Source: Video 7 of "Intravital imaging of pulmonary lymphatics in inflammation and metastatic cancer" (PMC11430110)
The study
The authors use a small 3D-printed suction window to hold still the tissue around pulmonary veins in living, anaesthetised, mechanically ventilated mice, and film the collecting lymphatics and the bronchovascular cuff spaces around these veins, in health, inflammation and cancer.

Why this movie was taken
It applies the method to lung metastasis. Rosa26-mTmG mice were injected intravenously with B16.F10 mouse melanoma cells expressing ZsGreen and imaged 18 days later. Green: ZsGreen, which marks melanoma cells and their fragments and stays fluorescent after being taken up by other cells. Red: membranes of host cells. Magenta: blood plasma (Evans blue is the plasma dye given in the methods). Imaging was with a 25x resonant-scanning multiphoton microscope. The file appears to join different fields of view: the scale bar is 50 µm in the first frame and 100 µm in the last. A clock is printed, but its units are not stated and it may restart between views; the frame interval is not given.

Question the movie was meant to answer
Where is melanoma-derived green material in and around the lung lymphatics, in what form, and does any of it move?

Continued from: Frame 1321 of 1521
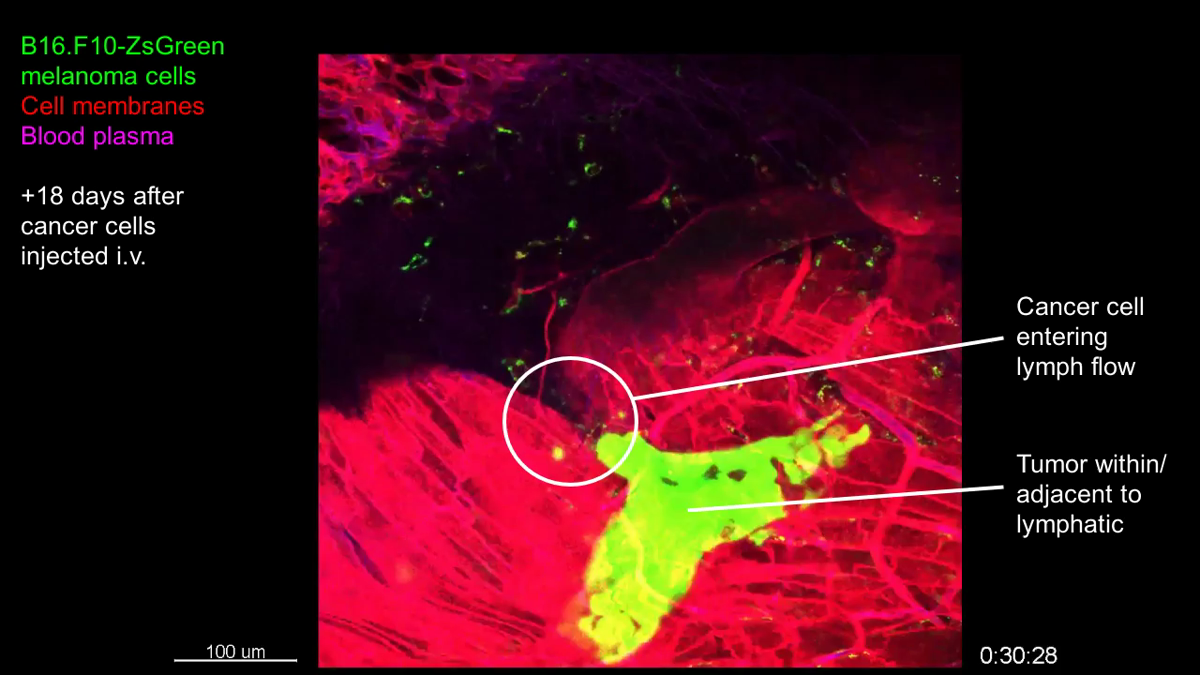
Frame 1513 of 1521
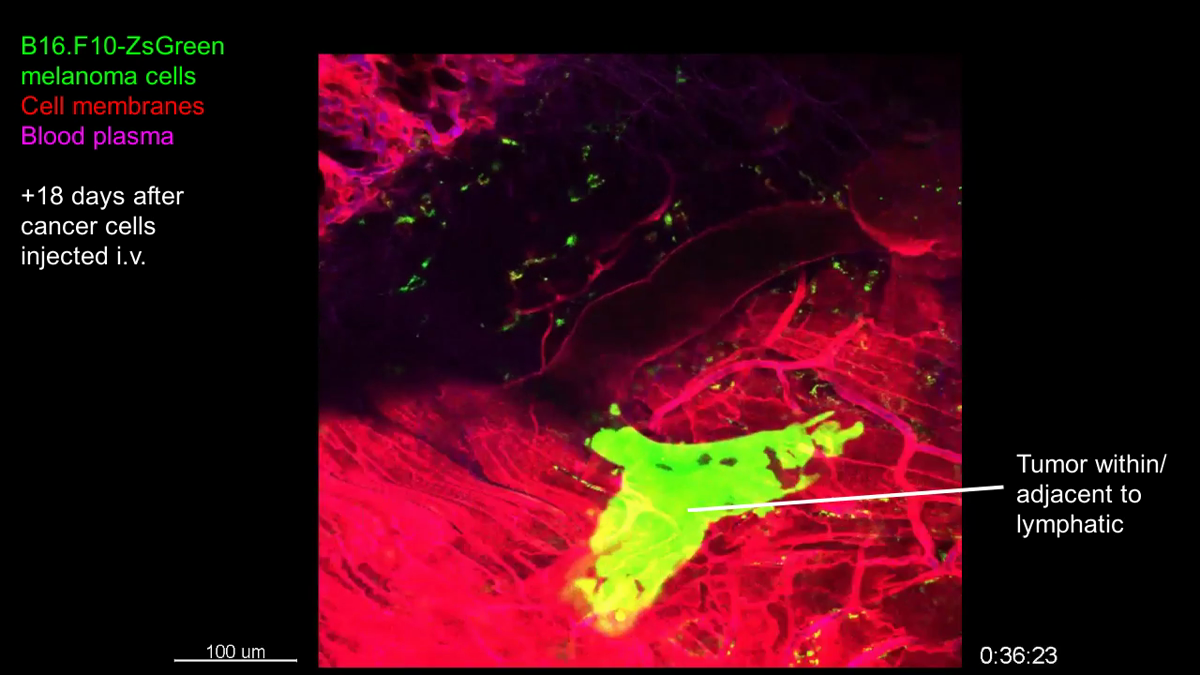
The body marked as entering lymph flow hovers beside the colony, then leaves, and other ZsGreen bodies follow. For about 100 clock units it wanders over roughly 25 µm relative to the lobe without net progress, sometimes drawn out into a streak, as happens when something moves fast during a scan. A loosely held body in surging lymph would do this. It then disappears from its place. Bright bodies and long streaks afterwards appear beside the lobe and then over the muscle sleeve, up to about 120 µm away, more than once. That order suggests flow away from the colony, but bodies cannot be followed as single tracks, layers shift, and one faint body was over the muscle beforehand. Cells or fragments moving in fluid beside the tumour are thus well supported; that they came off this colony is not.

A plasma-free channel between thin membrane walls, probably a lymphatic, approaches the blunt lobe, so the bodies may equally arrive from upstream. The small ZsGreen body beside the lobe stays throughout and abruptly doubles in area as bodies pass, probably because one lodged against it. The colony stays anchored. Scattered connective-tissue granules largely persist, consistent with a resident, probably phagocytic, pool.

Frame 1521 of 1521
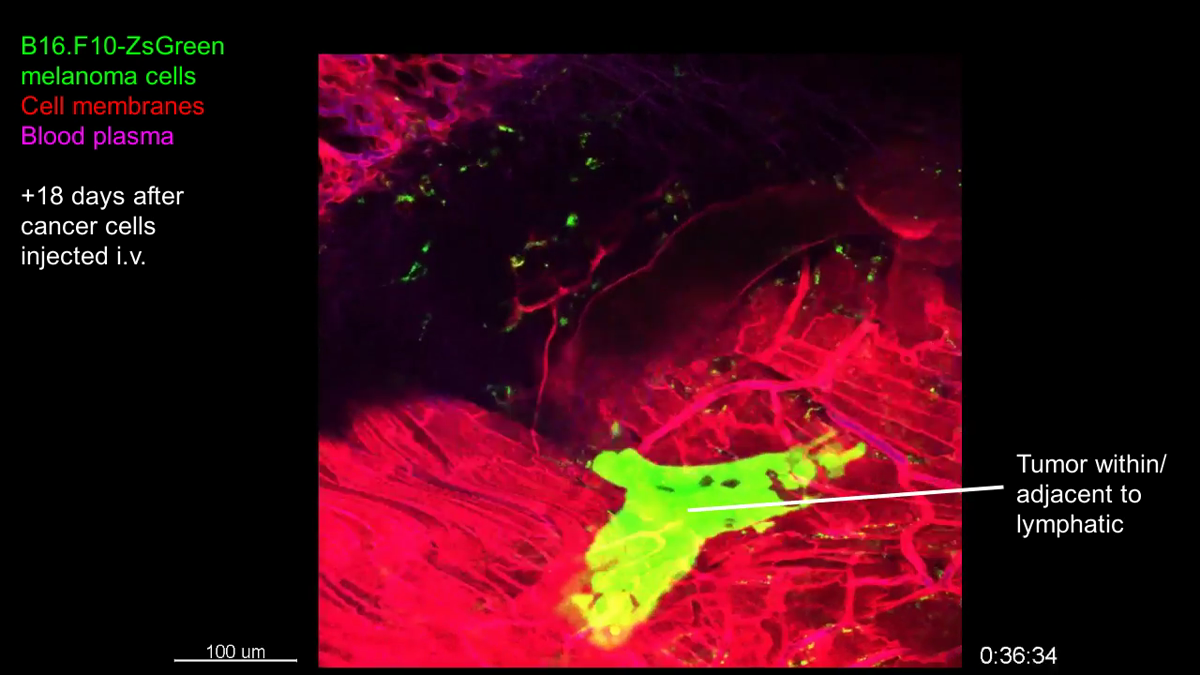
The melanoma colony stays anchored at its site, and the small ZsGreen knob at its blunt lobe is not released. Over about 11 clock units, the lobe and knob shift together by roughly 15–20 µm, their spacing nearly unchanged. The knob dims and looks narrower, probably because it is leaving the focal layer. The colony keeps its gaps and overall shape, moving with the muscle sleeve and its small vessels.

The connective-tissue granules move the opposite way by a similar amount, so the plasma-free channel between looks wider, and its wall beside the muscle becomes harder to trace. Breathing or vein pulsation probably pulled the tissue apart or shifted the layer; lymph filling is possible but not shown. No distinct ZsGreen body lies in the lumen.

Overall, the movie shows resident granules, an anchored colony, and one-way, intermittent cargo in two lymphatics, some of it inside host cells. Bodies also move beside this colony, but none is seen to detach from it.

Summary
In this lung, lymph drains along pulmonary veins, and melanoma-derived ZsGreen occurs there in three states: resident granules, moving cargo and a colony. Times are frame numbers, because the clock units are unstated.

Beside the first vein (frames 1–about 330), granules and clumps stay in the venous-side tissue, while host cells and ZsGreen bodies stream one way through a plasma-free vessel with valve leaflets, at about 20 µm per clock unit. One body waits at the leaflets (about 214–268) and then passes.

Beside the second vein (about 333–1316), small granules persist outside the labelled lymphatic. Cargo moves away from a membrane fold in separate episodes: a host cell with a ZsGreen core (373–451), a bright solid body (466–556), a dim group of specks (about 720–950), and a pair with accompanying host cells (about 1160–1270). Between these the lumen is nearly clear.

At the third site (1317–1521, clock 0:30:23–0:36:34), a colony about 240 µm across stays anchored on muscle-like tissue. A marked body hovers beside it until about 1372, then is gone; more bodies and streaks follow until about 1432. Breathing or heartbeat repeatedly shifts the layer seen.

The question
Largely answered. Melanoma-derived material lies in connective tissue around veins and lymphatics as granules and clumps, inside lymphatics as free bodies and within host cells, and as a solid colony within or beside a lymphatic.

It moves. In the second vessel, cargo can be followed for about 300–350 µm, always in the same direction, while outer granules swing up to about 45 µm with the tissue and return. The host-membrane ring around one ZsGreen core (373–451) is good evidence of leukocyte carriage. Solid bright bodies without a ring could be melanoma cells or fragments; ZsGreen cannot say whether they live. The dim specks also show in other channels and may not be pure ZsGreen.

Flow toward a node is not shown. Bodies move beside the colony, probably in lymph, but none is seen to detach from it, and they might come from upstream.

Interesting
1. ZsGreen lies in a seam within the vein's muscle sleeve (frames 337, 913). Connective tissue between muscle bundles may collect debris or offer an invasion path. The location is fairly certain; the cell type is unknown. Test: image z-stacks with macrophage, lymphatic and melanoma markers.

2. Cargo comes in episodes and can wait at a valve or near the fold (about 214–268; 720–840). Release may be episodic, or valves and slow wall-side lymph may gate it. Muscle is sparse in thoracic lymphatics (PMC13071358), so tissue motion may help drive flow, yet the authors' labels in a companion movie say flow and valve opening continue with the ventilator off. Irregular arrival is clear; its cause is not. Test: count cargo in fast volumes against ventilation and ECG traces, with inert lymph tracers and brief ventilator pauses.

3. A small ZsGreen body beside the colony's lobe doubles in area between frames 1420 and 1423, as other bodies pass, and stays. Passing cells may lodge there, which could seed growth. The step is clear; attachment of a new body is a guess, and a change of layer could contribute. Test: photoconvert the colony, then track converted cells in fast volumes with a lymphatic endothelial marker.

